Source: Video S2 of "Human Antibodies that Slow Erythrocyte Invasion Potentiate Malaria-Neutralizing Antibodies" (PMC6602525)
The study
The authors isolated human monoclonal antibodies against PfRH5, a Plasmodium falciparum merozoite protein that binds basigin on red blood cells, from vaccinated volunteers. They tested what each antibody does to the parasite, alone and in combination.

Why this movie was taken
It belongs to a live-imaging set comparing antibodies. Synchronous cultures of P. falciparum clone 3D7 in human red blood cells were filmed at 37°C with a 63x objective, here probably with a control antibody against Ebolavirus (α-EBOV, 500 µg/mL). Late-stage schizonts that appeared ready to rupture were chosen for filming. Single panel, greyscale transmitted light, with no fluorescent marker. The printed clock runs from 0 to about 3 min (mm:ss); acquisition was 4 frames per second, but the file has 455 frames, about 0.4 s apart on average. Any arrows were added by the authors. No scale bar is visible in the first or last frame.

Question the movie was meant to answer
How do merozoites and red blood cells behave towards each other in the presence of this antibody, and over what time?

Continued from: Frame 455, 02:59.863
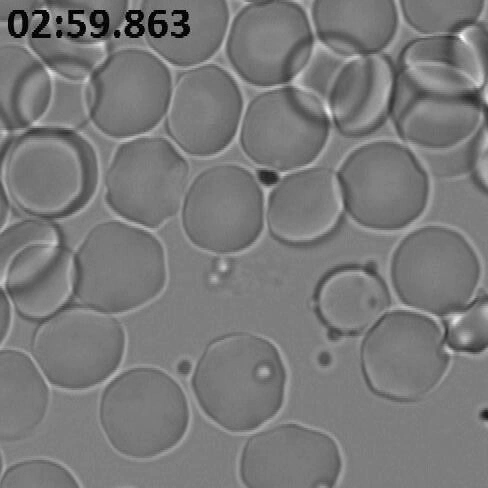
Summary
A *Plasmodium falciparum* schizont releases short-lived merozoites that must attach to a red cell, deform it, form a tight junction and enter. In other work, PfRH5 binding to basigin comes after strong deformation and before the junction. Here the schizont stayed intact, without measurable swelling to about 30 s, until 35.7 s. It then ruptured by about 36.1 s and scattered roughly ten visible merozoites within about a second, leaving a faint membrane ghost. Contacts at cell margins were evident by 42–44 s. The cell beside the burst site creased from about 51.1 s, the smaller cell buckled at about 55 s and the larger cell at about 59 s. Each elastically recoiled within seconds, but the first and third were folded repeatedly until about 01:14. One merozoite probably entered the burst-site cell between 01:18 and 01:25, 42–49 s after egress. That cell's outline shrank by about a quarter, then became nearly circular by about 01:54, thick-rimmed and later slightly beaded but without clear spikes. Other merozoites stayed outside or changed cells. The larger cell was folded again at 01:53 and 02:48, so activity declined but had not stopped.

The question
The movie answers the question partly. With antibody present, merozoites escaped, were held at red-cell margins within about 7 s and deformed cells strongly from about 15 to 36 s after egress (51.1, 55.5, 59.4 and 01:08.5). Contact and occasional deformation continued for over two minutes. Steps up to strong deformation therefore clearly occur, but they do not identify the antibody: blocking PfRH5 or basigin leaves deformation normal while strongly reducing entry and echinocytosis (PMC4344246). Entry is less certain: one body moved inside a smooth outline and stayed there (01:18.5–01:25.6, still present at 02:59.9), but attachment above or below the cell could look alike. Its host's lasting shrinkage and rounding, about half a minute later, fits the sphering that follows invasion, which leans toward α-EBOV. Many failed attempts and the lack of spikes keep R5.016 possible. One film cannot show whether the antibody changed frequency or timing.

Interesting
1. A merozoite held on the larger cell still accompanied strong folding about 131 s after egress (02:48). Its motor and adhesins may outlast its chance of entry, or entry may have been stalled. Folding is clear; the cause is uncertain. Actin inhibitors added after attachment, with labelled parasites and RON markers, could test this.

2. The burst-site cell, worked on by several merozoites, lost about a quarter of its outlined area and stayed nearly circular for over a minute, while the larger cell kept its size. In a companion movie of the same study, a cell attacked by several merozoites also ended small and round, whereas a second one, which a merozoite appeared to enter with little folding, kept its size. Repeated attack or rhoptry discharge, rather than entry itself, may therefore cause the loss; echinocytosis can occur without invasion (PMC4344246). I am fairly sure of the change, not its cause. Three-dimensional membrane imaging with calcium dye, comparing invaded cells with attacked but uninvaded ones, would help.

3. A merozoite associated with creasing of the larger cell later passed to its lower neighbour (02:02–02:24). Strong grip may be reversible, allowing another attempt. I am fairly confident of the transfer, less that this parasite caused the creases. Labelled merozoites tracked in three dimensions, with and without flow, could show whether detached parasites can still invade.

